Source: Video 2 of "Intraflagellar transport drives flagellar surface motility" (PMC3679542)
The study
The authors use single-molecule fluorescence imaging, optical trapping, motor mutants and a dynein inhibitor in the green alga Chlamydomonas reinhardtii. They test whether IFT, the motor-driven traffic of protein trains along the flagellum, has a part in the gliding of whole cells over solid surfaces.

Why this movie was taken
To follow individual IFT trains in live cells attached to glass by their flagella and able to glide. Two separate recordings are shown side by side. A (left): a cell expressing IFT20-GFP, window 24.1 × 24.9 µm. B (right): a cell expressing IFT27-GFP, window 24.5 × 24.9 µm; the text describes the IFT27-GFP gliding cells as pf18 (paralysed flagella). Bright spots are GFP-tagged IFT trains, imaged by TIRF. Arrows were added by the authors to point out particular trains. Both were acquired at 5 frames/s; no clock is printed, and playback relative to acquisition is not stated. Scale bars 5 µm. Panel A is black in the last frame, probably because its clip is shorter.

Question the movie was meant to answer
How do individual IFT trains behave relative to the glass, and is their behaviour related in any way to movement of the whole cell?

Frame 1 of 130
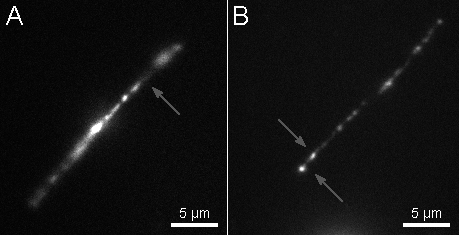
Each Chlamydomonas cell lies on the glass with its two flagella stretched in opposite directions, so the single line in each panel is probably both flagella, about 22-24 µm end to end. The cell body sits between them, mostly above the shallow TIRF field. Inside each flagellum, IFT trains run between the axoneme and the membrane: kinesin-2 carries them to the tip, and cytoplasmic dynein (dynein-1b) returns them to the base. IFT20 and IFT27 are both IFT-B subunits, so their GFP tags report the trains themselves. The flagellar membrane touches the glass through a glycoprotein coat. Its most abundant protein, FMG-1B, was long the favoured link, but cells lacking both FMG1 isoforms still stick and glide [PMC12021028], so the linking protein is open. If a train became linked through the membrane to the glass, its motor could pull the axoneme, and with it the cell, past the train. The movie can test this by comparing train positions with cell displacement.

At this moment, trains are spread along the flagella as discrete puncta in B. In A they are sharp along only part of the line and blurred elsewhere, probably where the flagella lie farther from the glass. A's brightest patch, near mid-line, is probably the IFT pool around the flagellar bases. In B, two bright puncta occupy one flagellar tip, where trains normally turn around. One frame cannot show which trains are moving, or whether either cell is gliding.

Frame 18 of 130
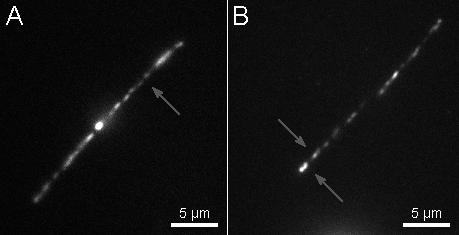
The IFT trains keep moving along the flagella while neither cell clearly glides. In B, both flagellar tips and a faint punctum held in one flagellum stay in place while trains stream from the base to both tips at about 2.2 µm/s if no frames were dropped. That matches kinesin-2-driven IFT27-GFP trains elsewhere [2.1 µm/s, PMC5662288]; tracks of returning trains are much fainter. So outward transport alone does not displace the cell. A dark gap near mid-line, about 11 µm from each tip, probably marks the two flagellar bases. One tip retains its bright IFT27-GFP signal, which ends elongated toward the base with a separate punctum behind it. This may be trains arriving and remodelling for return, and a pause there need not mean attachment to the glass.

In A, trains run both ways in the flagellum whose row of puncta sharpens, outward at about 2.4 µm/s and back at about 1.6 µm/s. The sharpening is probably the flagellum settling onto the glass and into the TIRF field, which would bring more membrane within reach of adhesion. The bright basal patch shifts only about 0.3 µm, too little to distinguish gliding from settling.

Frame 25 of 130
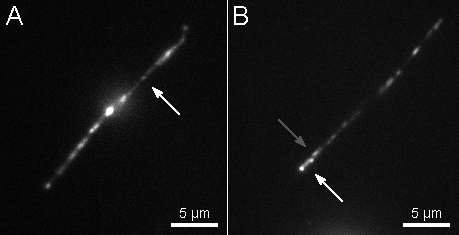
The cell in A now glides while an IFT train in its leading flagellum stays fixed to the glass, the relationship proposed at the start. The arrowed IFT20-GFP train first moves about 0.5 µm toward the base, then stops. The cell begins moving within one or two frames: the basal patch and trailing tip both advance about 2 µm toward the leading tip, while the train shifts less than 0.2 µm. Nearly all of that comes after frame 20, at about 1.8 µm/s if playback kept every acquired frame. The train-to-base distance falls from about 7 to 5 µm, so relative to the axoneme the train is still travelling retrograde. Dynein-1b, probably coupled to the glass through membrane proteins, is the likely motor, but a train stopping before movement does not prove it supplies the force. A longer patch farther out is carried forward about 0.7 µm, less than the cell, so it is only partly held. The leading tip kinks late, perhaps because it is pushed against a local attachment.

In B, an arrowed train near one tip has just paused, yet the cell stays put. Pausing alone may be insufficient, or pull from the other flagellum may oppose it.

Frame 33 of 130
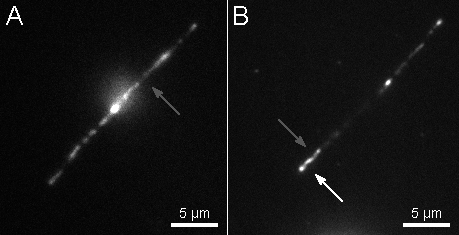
The cell in A slows first, and has nearly stopped gliding as its arrowed IFT20-GFP train comes free of the glass and resumes travel toward the base. The basal patch advances about 0.5 µm by frame 28, already at less than half its earlier speed while the train is still held, then hardly moves. From about frame 28, the train moves toward the base at roughly 1.5 µm/s, until it merges with the basal signal. That is close to the speed of this cell's other returning trains, and tagged IFT20 is known to return slowly [PMC5451262]. Dynein-1b probably keeps walking throughout: while the train is anchored its stepping draws the axoneme forward, and once the link breaks it moves the train instead. Slowing before release could mean rising resistance, or a second link already giving way. A longer patch farther out drifts back about 0.6 µm as the cell slows, as if relaxing after being dragged. The leading tip's kink straightens and the tip swings briefly, so it is not firmly attached.

In B, a train in the flagellum opposite the arrows runs about 4 µm to its tip at about 2.4 µm/s, a kinesin-2-like speed if no frames were dropped. The cell does not move, so freely moving anterograde cargo does not displace it, and the arrowed train still lingers near the other tip.

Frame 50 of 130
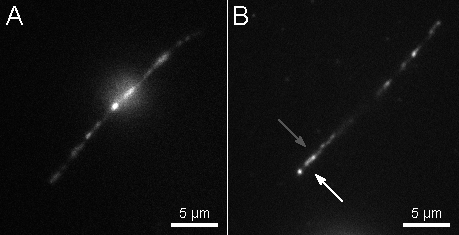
The cell in A stays parked while IFT continues, so its gliding stops without train traffic stopping. The basal patch barely moves. A compact IFT20-GFP punctum between the base and the outer long patch appears fixed at frames 36-41, then travels toward the base at roughly 1.4 µm/s by frame 47 and merges with the basal signal. That fits a paused train resuming dynein-1b-driven return, although successive trains could mimic the pause. The long patch is now nearly stationary relative to both glass and base, so it is not being driven along the axoneme and may be a stalled train or accumulation. Beyond it, the leading flagellum's end blurs and swings out of the TIRF field, so only its inner part seems adherent.

In B, the cell starts a slow creep toward the arrowed end: after frame 44 both tips shift together by about 0.3 µm, while a punctum in the opposite flagellum keeps its exact place on the glass, so this is not stage drift. The bright patch near the arrows drifts about 0.5 µm toward the base over the same frames, so it moves retrograde along the axoneme faster than the cell advances. In the opposite flagellum an outward train lingers about 2 µm from the base at frames 35-41, then a train continues from there about 2.3 µm toward the tip at about 2 µm/s, probably on kinesin-2; it may have picked up the paused material.

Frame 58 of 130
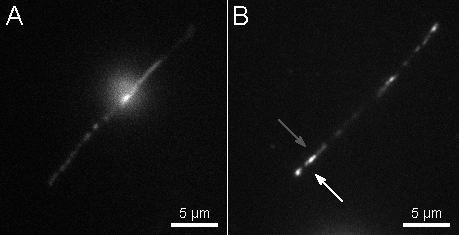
Kinesin-2 is loading both flagella in B at once, while the cell continues its slow creep. One IFT27-GFP train runs about 3.5 µm to the tip opposite the arrows, and another covers about 3 µm toward the arrowed tip, both near 2.1 µm/s if no frames were dropped. Both flagellar tips shift a further 0.3 µm or so toward the arrowed end, making about 0.5 µm since frame 44 at only 0.2 µm/s, while a punctum in the rear flagellum stays put on the glass. The outward trains are ten times faster and run in opposite directions, so they cannot account for this movement; a weakly held retrograde pull in the arrowed flagellum is more likely. The train heading for the arrowed tip merges with the arrowed patch, so freely moving trains can pass along an axoneme to where another train lingers. The merger, rather than new growth, probably explains the patch's brightening.

In A, the cell stays parked through frame 57. Its long IFT20-GFP patch and two bright basal signals, perhaps one pool per flagellum, hold position while the loose outer tip swings. At frame 58 the patch becomes a thin streak, the basal signals become one, and the trailing tip slips back about 0.2 µm. That is too abrupt for ordinary IFT; the cell has probably shifted in the TIRF field.

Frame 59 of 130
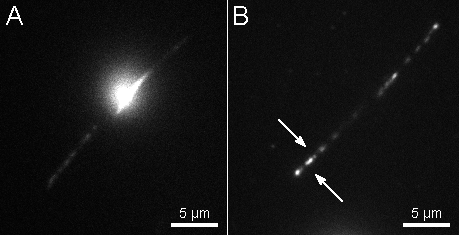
The cell body in A probably dips toward the glass as its leading flagellum starts to come away, which is a change in posture rather than gliding. The signal around the flagellar bases jumps to saturation within one frame, far too fast for IFT trains to deliver that much IFT20-GFP. More likely, the cytoplasmic and basal IFT20 pool, perhaps with autofluorescence, enters the TIRF field. In the same step the visible end of the leading flagellum draws back about 1.3 µm toward the cell, several times faster than a dynein-1b pull, so it is probably peeling or tilting off the glass. The trailing tip slips back by less than 0.2 µm, and its puncta keep nearly the same places but look dimmer. A change in illumination or display scaling, or a cut in the recording, could also contribute. The glare now hides the base as a reference for A.

In B, the front of an elongated IFT27-GFP signal advances about 0.5 µm toward the tip opposite the arrows, near 2.5 µm/s if frames are consecutive, consistent with kinesin-2. The newly merged train near the arrows shifts about 0.3 µm tipward while that tip barely moves, so it is still travelling along the axoneme. The second arrow lights up here, so the authors count a second train in this flagellum as paused.

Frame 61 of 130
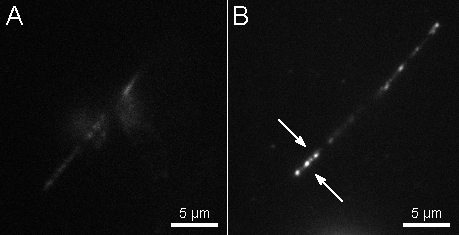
The leading flagellum in A comes off the glass and the cell body lifts with it. The flagellum's visible end draws back another 1.5 µm by frame 60, and at frame 61 only a short stub near the cell still lies in the TIRF field. The basal glow persists at frame 60, then collapses by frame 61, much too fast for IFT to clear that much IFT20-GFP, so the earlier glare was probably the body tipping down as the flagellum peeled, though a cut or illumination change remains possible. Faint haze stays on both sides of a dark gap, with a faint arc to one side that may be the freed flagellum. The trailing flagellum stays down, but its tip slips outward about 0.3-0.4 µm, as expected if it alone now holds a moving cell; I would not infer gliding.

In B, kinesin-2 keeps delivering trains to both tips while the cell stays put. The elongated IFT27-GFP signal resolves into two puncta moving together about 1 µm toward the unarrowed tip, near 2.6 µm/s if no frames were dropped. In the other flagellum, a punctum behind the arrowed patch closes on it at roughly 2.3 µm/s. The patch itself creeps another 0.4 µm tipward while the tip holds still, so it is moving along the axoneme without dragging the cell.

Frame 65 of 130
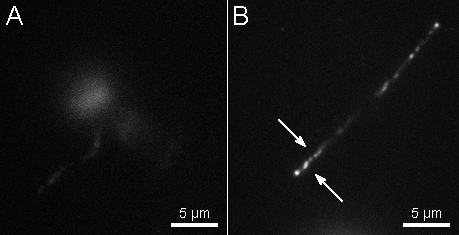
The cell in A is losing its hold on the glass and now pivots on what was its trailing flagellum. The leading flagellum leaves the TIRF field by frame 62. The trailing one stays down near its tip but bends sharply toward the cell body, and its tip slips outward about 0.6 µm. The cell body's haze moves away from the old flagellar line and alternately brightens and dims, so the cell is probably rocking. Axonemal dynein-driven bending may be levering it up, but passive swinging is possible at this frame rate. None of it is IFT-linked gliding.

In B, both tips stay fixed while kinesin-2 continues outward transport. One IFT27-GFP train covers about 1.7 µm toward the unarrowed tip at roughly 2.1 µm/s, and that tip's paired signals condense into one. Near the arrows, a bright cluster moves about 1.2 µm tipward at around 2 µm/s after frame 62. By frame 64 it has reached the place between the arrows where signal already lingered, and the brightest signal now rests there, so mobile trains feed a stationary site.

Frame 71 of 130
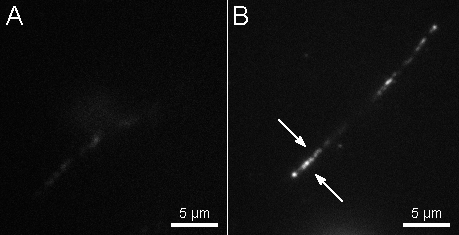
The cell in A is re-establishing its two-flagella hold on the glass, so the detachment described at frame 65 is at least partly reversible. The cell body stays low, and the freed flagellum appears as a blurred arc until about frame 69. That flagellum then swings back toward its original side, and the body's glow largely leaves the TIRF field by frame 71. The old trailing flagellum straightens into dim IFT20-GFP puncta. The cause could be axonemal bending or renewed membrane adhesion; no IFT-driven pull is evident.

In B, the cell resumes its creep toward the arrowed end after a pause of nearly 2 s. From about frame 67 both tips shift together by 0.3-0.4 µm, roughly 0.4 µm/s if no frames were dropped. IFT27-GFP signal between the arrows stays near the same place on the glass while its gap to the advancing tip widens by about 0.5 µm. That fits anchored trains being driven retrograde along the axoneme by dynein-1b, although incoming trains merge there, so one train's identity is uncertain. Outward transport continues in the opposite flagellum.

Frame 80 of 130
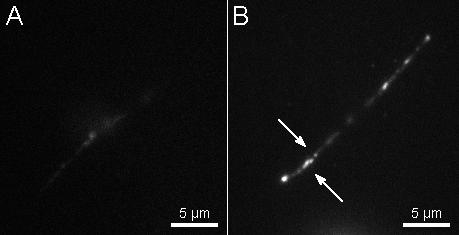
The cell in B is now clearly gliding toward the arrowed end, with IFT27-GFP trains held on the glass inside its leading flagellum. Both tips advance about 1.1-1.4 µm, building from roughly 0.4 to 0.8 µm/s if no frames were dropped. The signal between the arrows moves no more than about 0.2 µm, so its gap to the leading tip widens by about 1.3 µm. The axoneme is therefore sliding past held material in the retrograde sense, as expected if dynein-1b pulls against a membrane-glass link, though merging trains still blur identities. A punctum in the trailing flagellum also keeps its place on the glass, so there the axoneme slides the opposite way past it. Material can thus be held in both flagella at once; the rear one may be passive drag. The leading tip bends slightly and brightens as neighbouring puncta condense there. In the trailing flagellum, kinesin-2 probably carries a train outward about 2.5 µm, against the glide.

The cell in A realigns its freed flagellum opposite the other, still faint, and its body glow flares at frame 73 before receding. It is resettling rather than gliding.

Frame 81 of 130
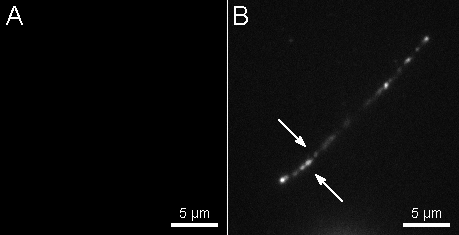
The cell in B keeps gliding toward the arrowed end while its leading flagellum retains held IFT27-GFP trains. The leading tip, the dim basal region and the trailing tip all shift the same way by about 0.15-0.3 µm, roughly 1 µm/s if these frames are consecutive. The brightest signal between the arrows moves less than about 0.1 µm, so the axoneme continues to slide past it, consistent with anchored dynein-1b pulling. That elongated signal now resolves into at least two puncta, so several trains may share the load, though which of them pull is unknown.

In the trailing flagellum, two trains advance outward about 0.15-0.2 µm against the glide. Adding the cell's motion gives nearly 2 µm/s along the axoneme, a plausible kinesin-2 speed, though one frame step is a rough measure.

A is now black, most likely because its recording ended, so whether that cell fully re-adhered or glided again remains unknown.

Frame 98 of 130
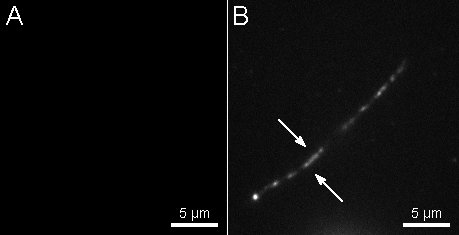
The cell in B glides steadily, and its held IFT27-GFP material comes much nearer the flagellar base. Both tips advance about 3.3-3.4 µm, close to 1 µm/s if no frames were dropped, while the brightest signal between the arrows stays within roughly 0.4 µm of its place on the glass. Its gap to the leading tip nearly doubles, from about 3.4 to 6.4 µm, so the axoneme has slid some 3 µm past it, and about 3 µm of track remains before the base. This sustained near one-to-one exchange strengthens the case for dynein-1b pulling on a glass-anchored train. The signal also lengthens toward the base as other puncta join it, so the load-bearing trains may change.

In the trailing flagellum, the long-held punctum keeps its place on the glass until the retreating tip reaches it near frame 86, and afterwards nothing is left there, so it is swept along rather than setting the cell's speed. Outward trains reach the tip by frame 87 and brighten it, so kinesin-2 delivery continues during gliding. The tip later kinks and dims, perhaps as trains leave or the tip lifts out of the TIRF field. If this cell is pf18, with paralysed flagella, such bending is probably passive.

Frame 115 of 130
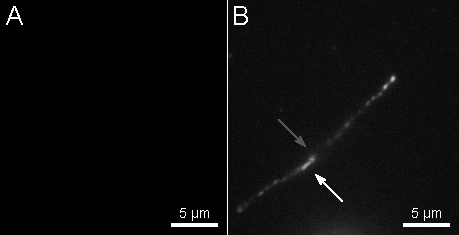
The IFT27-GFP trains that B's cell is gliding past now appear to be running out of track, and the glide slows. Both tips move about 2.1-2.3 µm toward the leading end, at roughly 0.7-0.8 µm/s until frame 107, then nearer 0.4 µm/s if no frames were dropped. The held signal's outer end stays nearly fixed at first, then drifts up to 0.6 µm forward. Its inner end approaches the trailing tip until about frame 109, then keeps a constant distance of 12 µm from it, as expected once material reaches the leading flagellum's base and travels with the cell.

The authors fade one arrow by frame 104, which probably marks the end of one train's hold. Fewer anchored dynein-1b motors could explain the slowing, but weaker adhesion or opposing pull could too.

The leading tip dims as puncta spread behind it, probably as trains depart. The trailing tip straightens and brightens again, so its earlier fading was temporary.

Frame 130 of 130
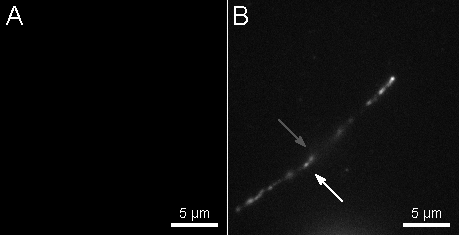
The cell in B stops gliding once the held IFT27-GFP material sits about 1 µm from the base of its leading flagellum, while IFT itself keeps running. The leading tip advances only about 0.2 µm, nearly all by frame 117, and the trailing tip stays put. The held signal shortens and dims but keeps its place on the glass, and the authors leave its arrow lit. So material can remain held after the cell stops, consistent with anchored trains having almost reached the end of their track; loss of dynein-1b's pull or an opposing hold would look similar.

Kinesin-2 probably drives the continuing outward traffic: a patch in the leading flagellum moves about 4 µm tipward and one in the trailing flagellum about 3 µm, both near 2 µm/s if no frames were dropped. After frame 127, a punctum separates from the basal signal into the leading flagellum at similar speed, suggesting a new train entering.

Across both recordings, gliding accompanies trains held in the leading flagellum while the axoneme slides past, whereas freely moving trains leave the cell still. Material held in the trailing flagellum, and held trains without gliding, show that holding alone is not enough. That supports anchored dynein-1b as the motor, but only motor perturbation can establish it.

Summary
Chlamydomonas adheres to glass by two opposed flagella. In each, kinesin-2 probably carries IFT trains to the tip and dynein-1b returns them. If a returning train becomes linked through the membrane to the glass, dynein stepping should pull the axoneme, and the cell, past it. Times assume 5 frames/s with none dropped; B's outward trains at about 2.2 µm/s match the published IFT27-GFP rate [PMC5662288].

In A, the cell glided about 2 µm at 4-5 s (frames 20-25), at about 1.8 µm/s, while the arrowed IFT20-GFP train stayed almost fixed. It slowed while the train was still held, and nearly stopped as the train ran to the base (5.5-6.5 s). From about 11.5 s its leading flagellum peeled off the glass, the body flared and rocked, and the flagellum then partly resettled before the panel went black.

In B, the cell stayed still for about 9 s despite outward trains. It crept about 0.5 µm (9-11.5 s), paused, resumed at about 13 s, glided at close to 1 µm/s (16-20 s), slowed, and stopped near 23 s. It travelled about 8 µm, while IFT27-GFP material stayed held on the glass and shifted from near the leading tip to within about 1 µm of the base. IFT continued afterwards.

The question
The movie answers clearly that train behaviour and cell movement are related, but only partly answers why. Trains either run along flagella or stop relative to the glass. Gliding coincides with held trains in the leading flagellum, past which the axoneme slides: A, frames 20-25; B, frames 67-98. In A, gliding nearly ends as the train resumes its return (frames 28-33), though slowing starts a few frames earlier. Freely moving trains leave B's cell still (frames 1-43). Holding is not sufficient: A's outer patch stays almost fixed without gliding (frames 36-57), and a punctum in B's trailing flagellum is held on the glass both before and during the glide. Train mergers blur identities in B. With two cells and no motor perturbation, neither dynein-1b nor force production is proven.

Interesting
1. B's glide ends as held material comes within about 1 µm of the leading flagellum's base (frames 109-130). Anchor position may therefore limit run length. Moderately sure, because loss of pull or an opposing hold would look similar. Test whether run length matches the initial train-to-base distance across many cells.

2. Some stationary material accompanies no gliding (B, frame 25; A, frames 36-57), and some sits in the trailing flagellum (B, frames 1-84), where the axoneme slides past it the wrong way for a dynein-1b pull. It could be stalled, too little to pull, or passive drag. Sure of the stationary signals, unsure of the reason. Compare one-flagellum cells, or cut one flagellum by laser, while imaging tagged dynein-1b and IFT together.

3. A's leading flagellum lifts off and partly returns while the cell pivots on the other (frames 58-80), so adhesion may be controlled separately in each flagellum. Fairly sure of the detachment, unsure whether it is active. Image flagellar contact by interference reflection alongside IFT, in cells with motile and paralysed flagella and with altered membrane glycoproteins; FMG1 loss alone leaves adhesion and gliding intact [PMC12021028].

